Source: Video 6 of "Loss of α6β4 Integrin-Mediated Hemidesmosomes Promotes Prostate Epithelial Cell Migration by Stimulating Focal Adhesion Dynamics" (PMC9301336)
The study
The authors use benign (RWPE1) and malignant (PC3, from a bone metastasis) human prostate epithelial cell lines, either parental or CRISPR-depleted of α6- or β4-integrin, the two subunits that form hemidesmosomes, and compare cell migration and focal adhesions.

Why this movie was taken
It is one of six movies (S1-S6) for single-cell tracking. Cells were seeded sparsely on fibronectin-coated 6-well plates, allowed to settle for 15 h, and filmed at 37°C and 5% CO2. Single panel, phase contrast, 10x objective, no fluorescent marker; grey levels are optical contrast only. One image every 2 min for 3 h (91 frames). No scale bar or printed clock. The file has no descriptive caption or label; if the movies follow the order of the text, this one is PC3 with β4-integrin depleted, but the cell line and genotype are unsure.

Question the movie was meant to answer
How do individual cells of this variant move when sparsely seeded, in speed, direction and edge activity?

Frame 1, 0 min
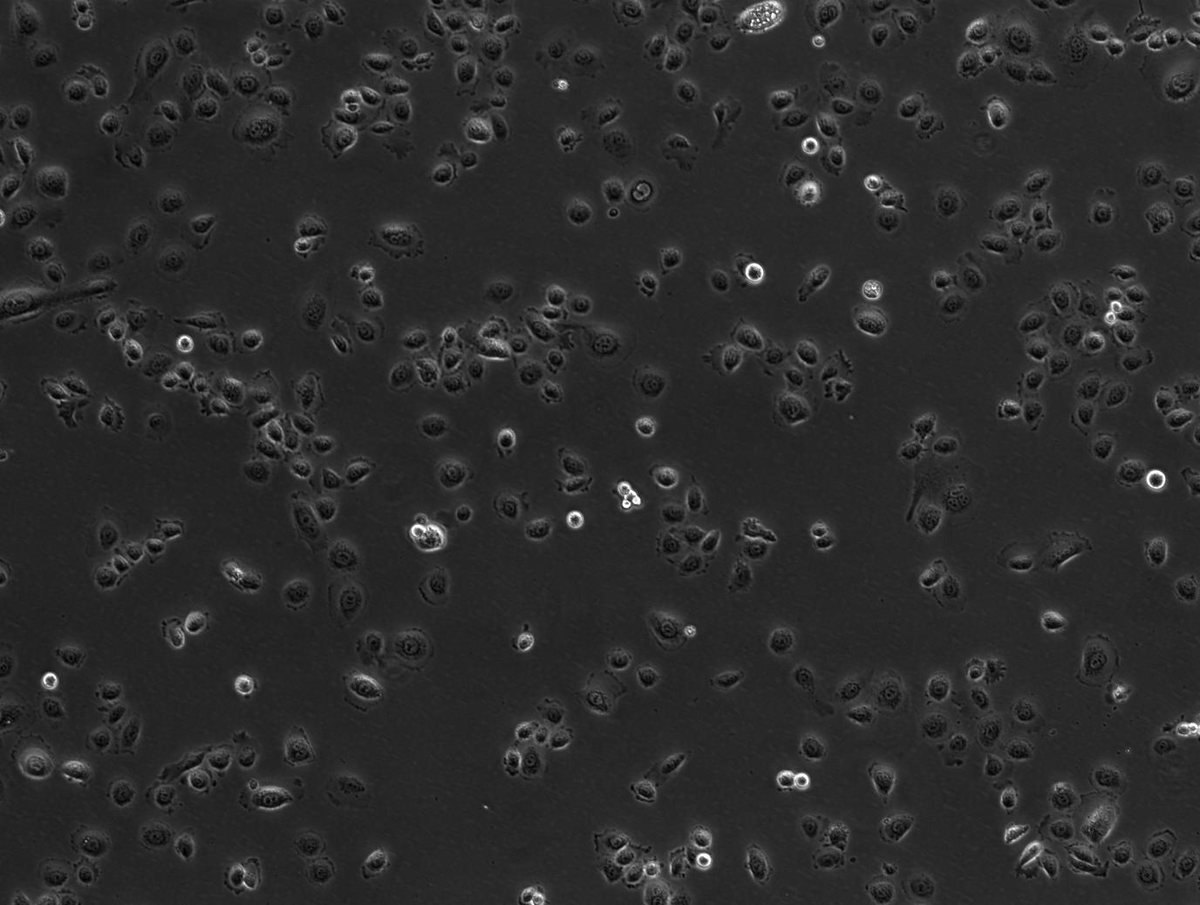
These are human prostate epithelial cells on fibronectin, probably PC3 cancer cells lacking β4-integrin, though neither line nor genotype is confirmed. A crawling cell pushes out a lamellipodium by polymerising actin, grips fibronectin through integrins in focal adhesions (mainly α5β1 and αv types in other cells), and pulls its rear forward with actomyosin. Hemidesmosomes, built on α6β4 and tied to keratin through plectin, normally steady epithelial cells and restrain this machinery; in earlier wound-closure assays, PC3 cells lacking α6 or β4 migrated faster than their parents [PMC9307480]. Without β4, no hemidesmosome can form, and α6 is left to pair with β1. The movie asks how fast, how straight and with what edge activity such cells then move.

After 15 h most cells have attached and spread, with a nucleus and nucleoli visible inside a thin skirt of cytoplasm. Many have ragged, ruffled margins, and a few carry a one-sided fan or a drawn-out tail, so some are already polarised, but a still frame cannot show that they migrate. Spreading is uneven: compact cells sit beside a few very large ones, probably polyploid. Bright round cells have little substrate contact and could be mitotic, loosely attached or dying; one clump of small bright spheres near the centre could be a fragmenting apoptotic cell or several weakly attached, blebbing cells. Many cells touch in loose groups, so neighbours may influence their paths.

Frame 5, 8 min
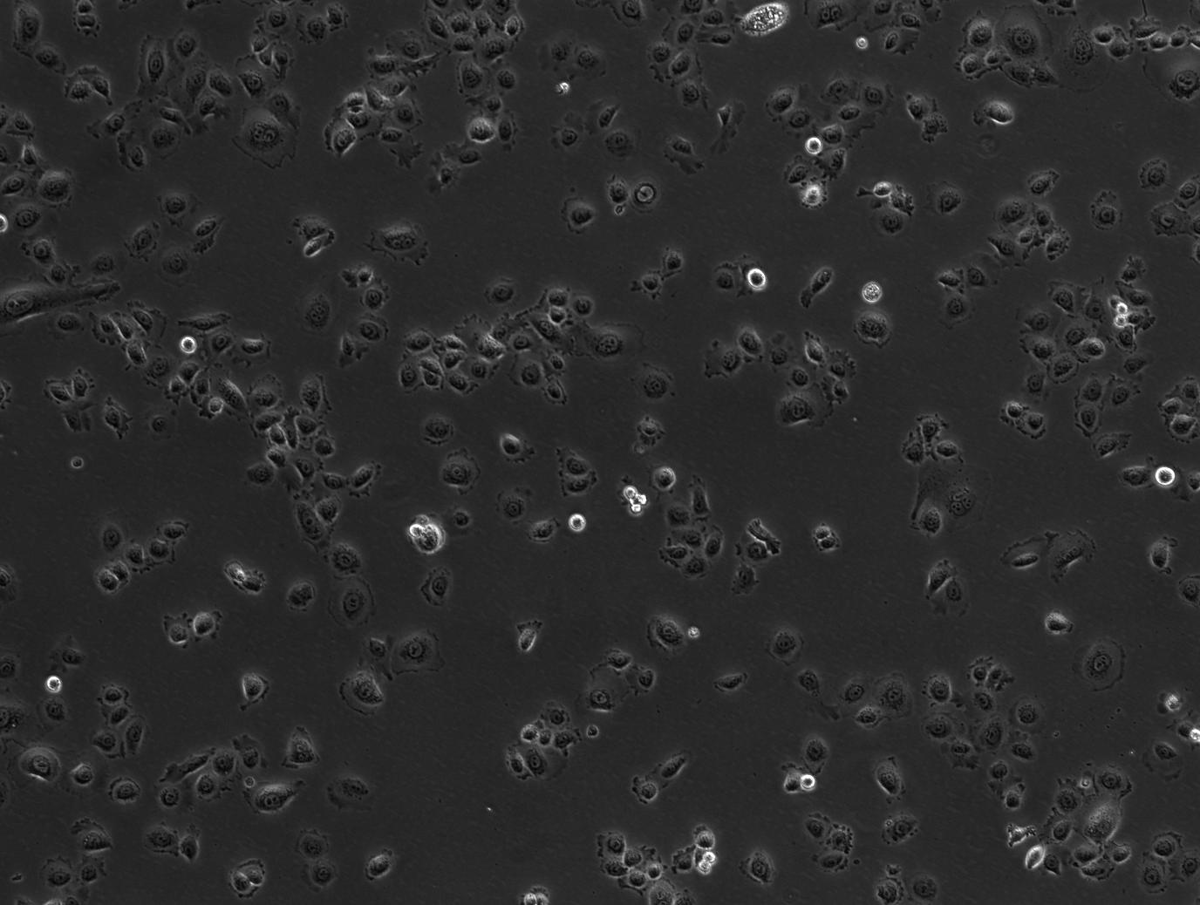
The attached cells are working their edges rather than travelling: across the field, margins have become more ragged and spiky, while most nuclei keep their places relative to neighbours once a small shift shared by the whole field is discounted. Actin is probably driving short protrusions on several sides at once, with no front yet winning.

One bright, round cell in a group at the bottom edge is dividing: it is a sphere at 4 min, oval at 6 and waisted into two bodies by 8, so some of the rounded cells are in mitosis.

Others have flattened. One isolated cell low on the left has become triangular, another near the centre has drawn into a wedge, and one member of a bright doublet has dimmed and spread while its partner stays round. These were viable cells with weak contact, now extending over fibronectin. Other round cells and the bright central clump have not spread.

So many cells spreading together suggests recovery from cooling or handling as filming began, though that is a guess, and a focus change could exaggerate the sharper edges. Eight minutes is too short to judge speed or persistence.

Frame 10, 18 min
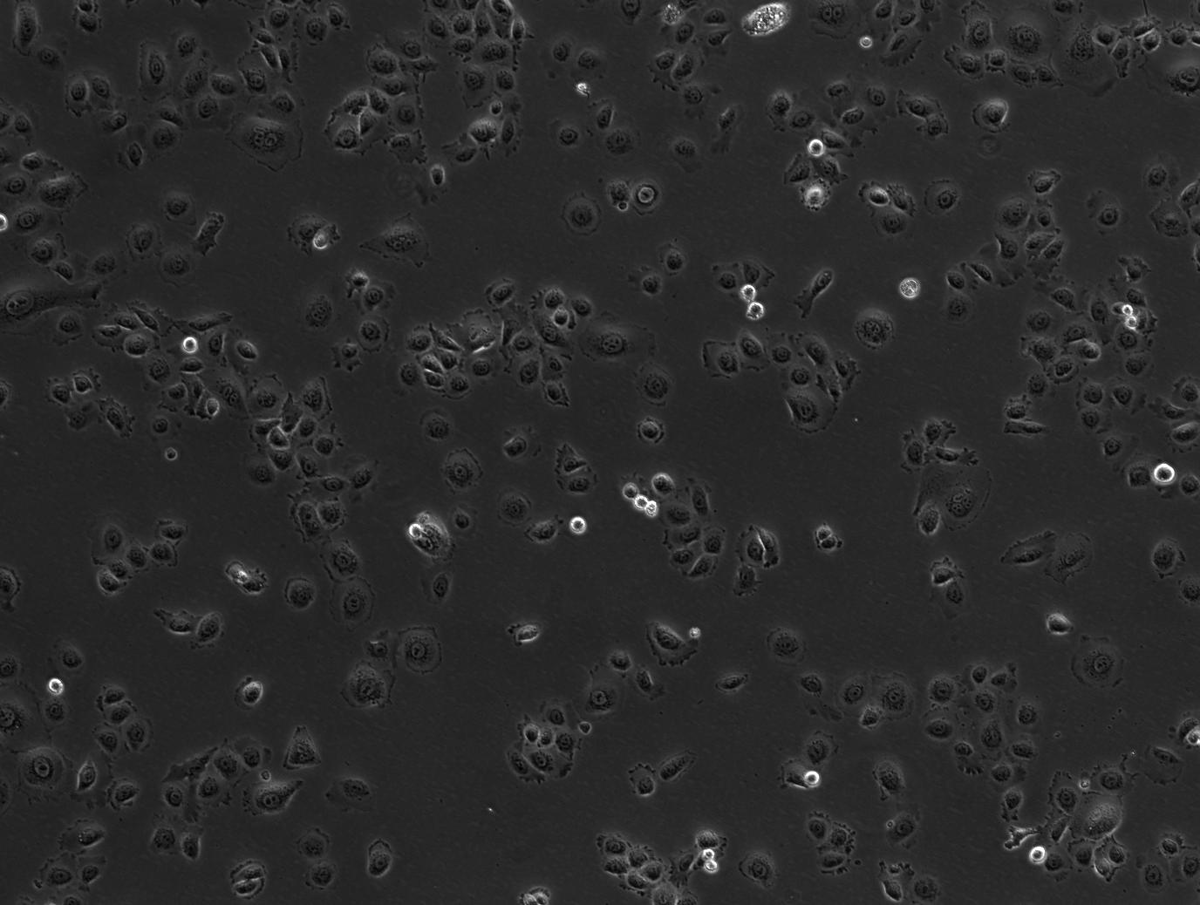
Mitosis accounts for more of the rounded cells. The bottom pair completes its separation by 10-12 min, and one bright, rounded cell above the centre is round at 8 min, elongated at 10, waisted at 12 and two touching spheres by 14. In other animal cells, the anaphase spindle activates RhoA at the equator, and an actomyosin ring pinches the cell; that probably drives these roughly 4-6 min cleavages. The daughters of the above-centre cell remain round and have swung round each other slightly, so they are still weakly anchored and have yet to respread. A midbody may still join them, though phase contrast at 10x cannot show it. A taut, lens-shaped cell in the lower right draws into a sphere by 14-16 min and may be entering mitosis.

Elsewhere, cells still reshape more than they travel. The isolated triangular cell low on the left has rounded up again, so its earlier spreading was reversible rather than a settled recovery. A granular sphere right of the dividing cell slides several times farther than spread neighbours without any visible protrusion, so it is probably loose and carried by the medium. Tracking it would falsely inflate migration speed.

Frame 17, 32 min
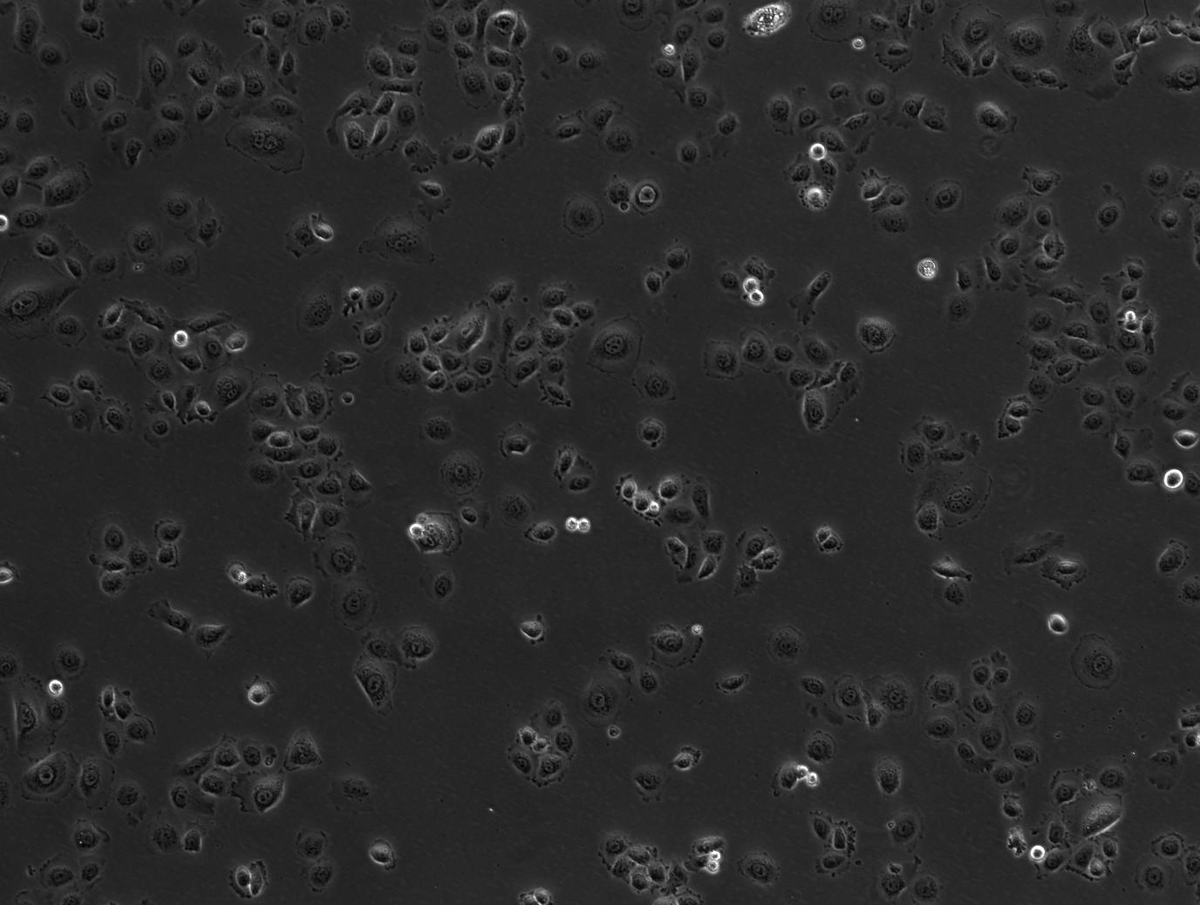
Two more rounded cells complete division: the isolated one near the centre and one at the edge of a small group in the lower right. Each is still a single body at 20 min, elongates by 24 and is two touching spheres by 28, close to the earlier pace. More of the bright, round population is therefore mitotic than the opening frame could establish, and these cells are proliferating on fibronectin. The above-centre daughters remain round about 18 min after separating, so rebuilding adhesions is much slower than cleavage, at least for this pair. The bright clump near the centre opens by contrast: two of its bodies flatten into dark, spread cells by about 32 min, so it was not simply a dying cell in fragments.

Some spread cells are now remodelling asymmetrically. A large cell at the left margin shortens its long process while its nucleus shifts only slightly, and a big cell left of centre has drawn into a teardrop. Actomyosin contraction with local adhesion release probably drives both, but neither has become clear, sustained migration. The granular sphere keeps drifting, and a tiny bright sphere near the top travels farther in irregular steps; both are probably loose.

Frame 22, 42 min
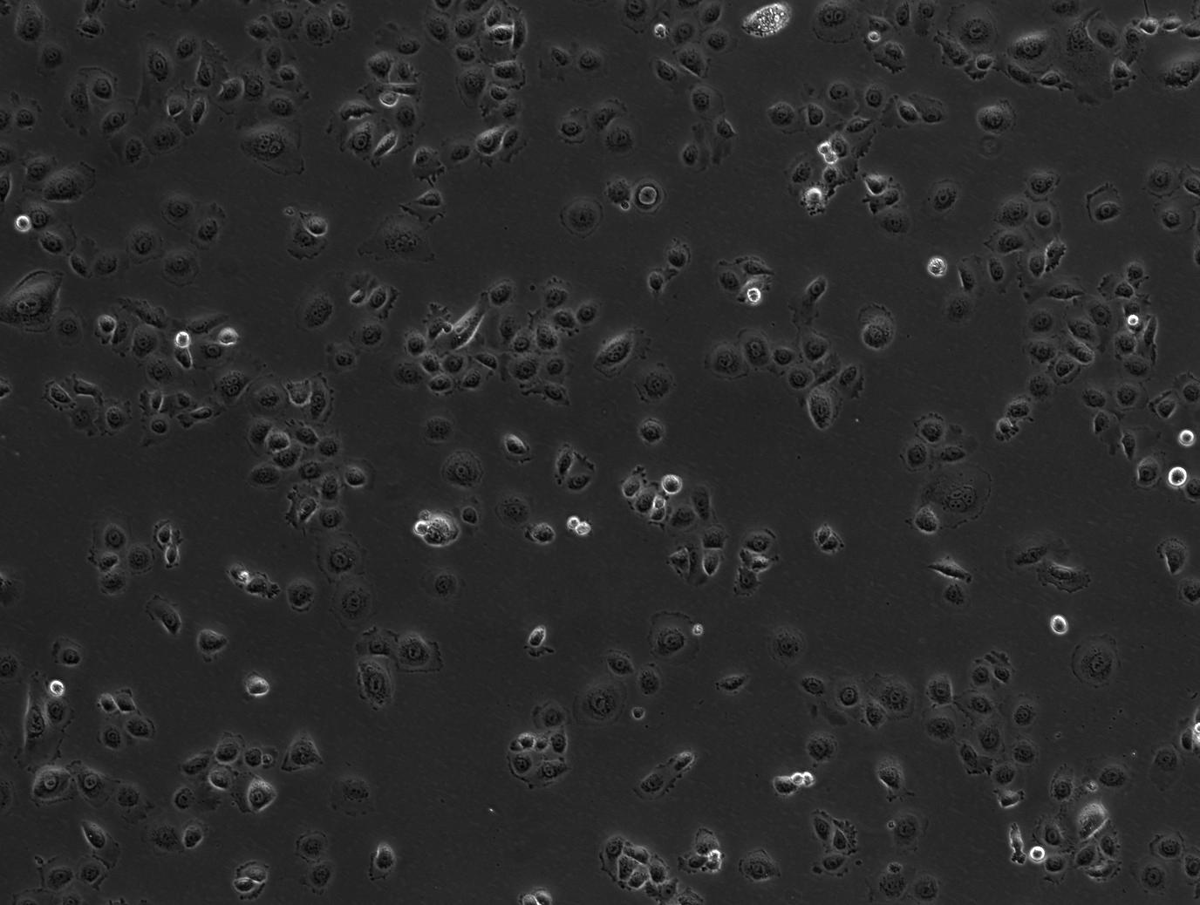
A fifth cell divides, this one in a group up and right of centre: it is still one sphere at 38 min, elongated at 40 and two touching bodies at 42. A member of the small group just right of centre rounds up by 38 min and an oval cell at the right margin also becomes spherical; both may be entering mitosis, though detachment would look similar. One above-centre daughter loses its bright, round form by about 36 min while the other stays round, so sisters can rebuild adhesions independently. The bottom pair behaves the same way, with one daughter flattening from about 38 min. The remaining bodies of the central clump are flattening as well.

Contraction is reshaping large cells: a disc-like one left of centre narrows to a spindle, and the left-margin cell finishes drawing in its process. Actomyosin pulling on unequal adhesions could explain both, but neither has clearly relocated. Several small spheres drift together in roughly one direction (up and right) without protrusions, strengthening the case for medium flow over crawling.

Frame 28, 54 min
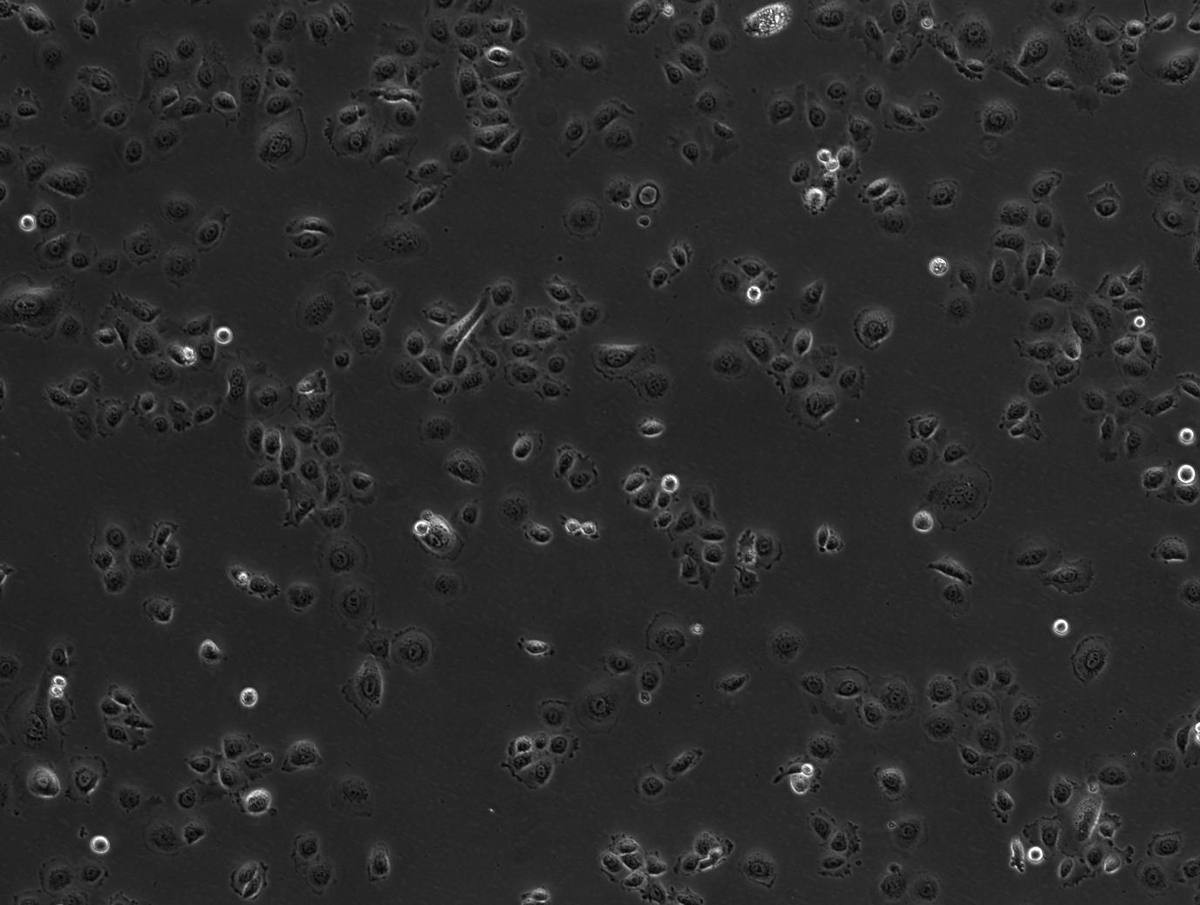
The cells keep cycling between strong and weak adhesion, with division prominent. A sixth cell divides near the lower-left margin: it is a sphere at 46 min, elongated at 48 and two touching bodies by 50. Others round up: an isolated cell on the right becomes a sphere by about 46-48 min, an isolated oval cell low on the left by about 50, and a wedge-shaped cell near the lower-left corner by 52, while one beside the very large cell right of centre is still drawing in. Cdk1-driven adhesion disassembly, known from other cells [PMC6122981], and cortical contraction are probably preparing mitosis, though simple detachment remains possible. The two cells that rounded by 42 min remain uncleaved.

The near-centre daughters, born about 28 min, have moved slightly apart and begun to flatten, so respreading takes tens of minutes. One bright cell in the left-hand group turns lumpy by 52 min after staying smooth and round since filming began, suggesting blebbing and perhaps apoptosis.

A large lower-left cell narrows from a block into a spindle, with little nuclear displacement. Contraction still outpaces migration here.

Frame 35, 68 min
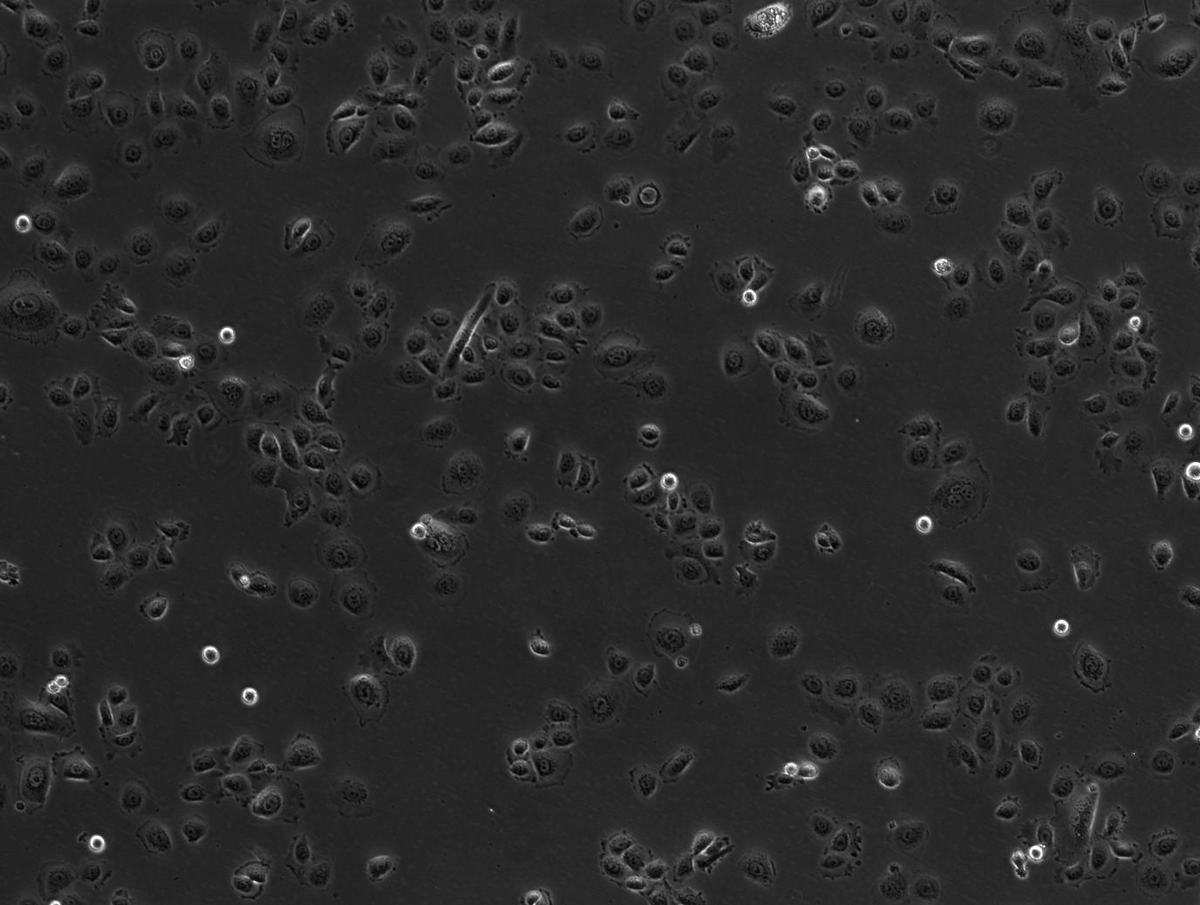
The daughters and several contracted cells are now regaining adhesion, so rounding and contraction here are largely reversible. The near-centre pair, born about 28 min, has become flat and ragged-edged by 68 min, placing respreading near 40 min after cleavage. The bright doublet in the group up and right of centre, the daughters born at 42 min, loses its round form sooner, between 60 and 64 min, whereas the lower-left-margin daughters, born at 50 min, stay round.

Two large cells relax as well: the left-margin cell broadens into a disc, and one beside the long central spindle loses its taut edge. Falling actomyosin tension and renewed actin protrusion could explain both.

I see no clear new cleavage. An isolated cell on the lower left withdraws its tail and becomes a sphere by 60 min, and another in the lower right is rounding; both could be entering mitosis or detaching. The lower-right cell round since about 16 min bulges at one edge around 60-66 but stays single. The two cells round since 42 min also remain undivided, so mitosis there is unproven. Most spread cells still change shape more than position.

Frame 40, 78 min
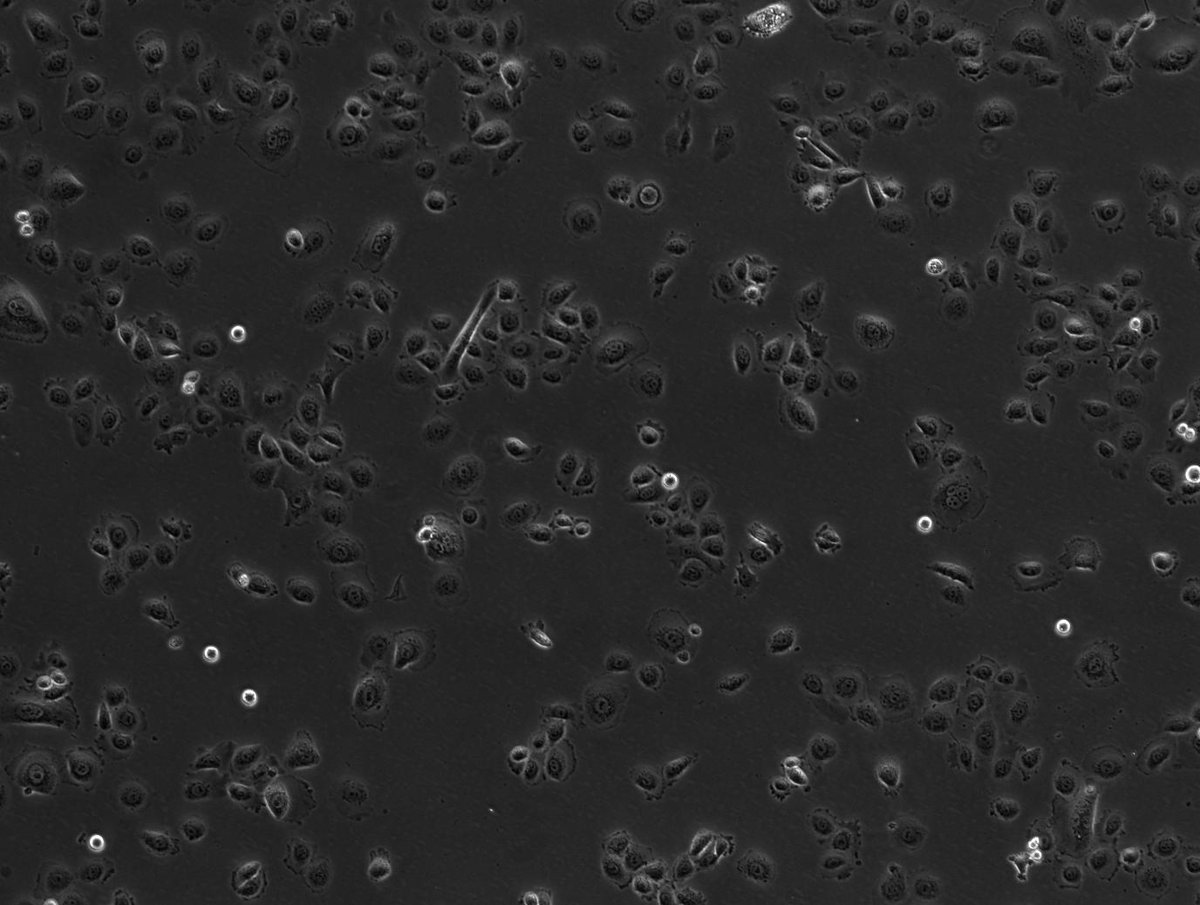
Cell division continues, with three more cleavages at this movie's usual pace. A sphere near the left margin is elongated at 70 min and two bodies by 72-74, and the lower-right cell, round since about 16 min, is waisted at 72 and two spheres by 74. The right-margin cell that rounded by about 36 min elongates at 74-76 and is paired by 78. The long round phases of the last two, roughly 55 and 40 min, were therefore mitosis. The lumpy cell in the left-hand group now also resolves as two touching bodies, so a daughter pair becomes as plausible as the apoptosis I suggested earlier. The lower-left-margin daughters are dimming and starting to spread, roughly 28 min after cleavage.

Contraction is reversible too. The left-margin giant, recently relaxed, tightens again into a wedge with a taut edge, and a spindle cell up and left of centre becomes compact. In the group up and right of centre, cells stretch abruptly between 68 and 70 min into taut spindles that persist, probably as actomyosin pulls against remaining adhesions. Most nuclei still show little net migration.

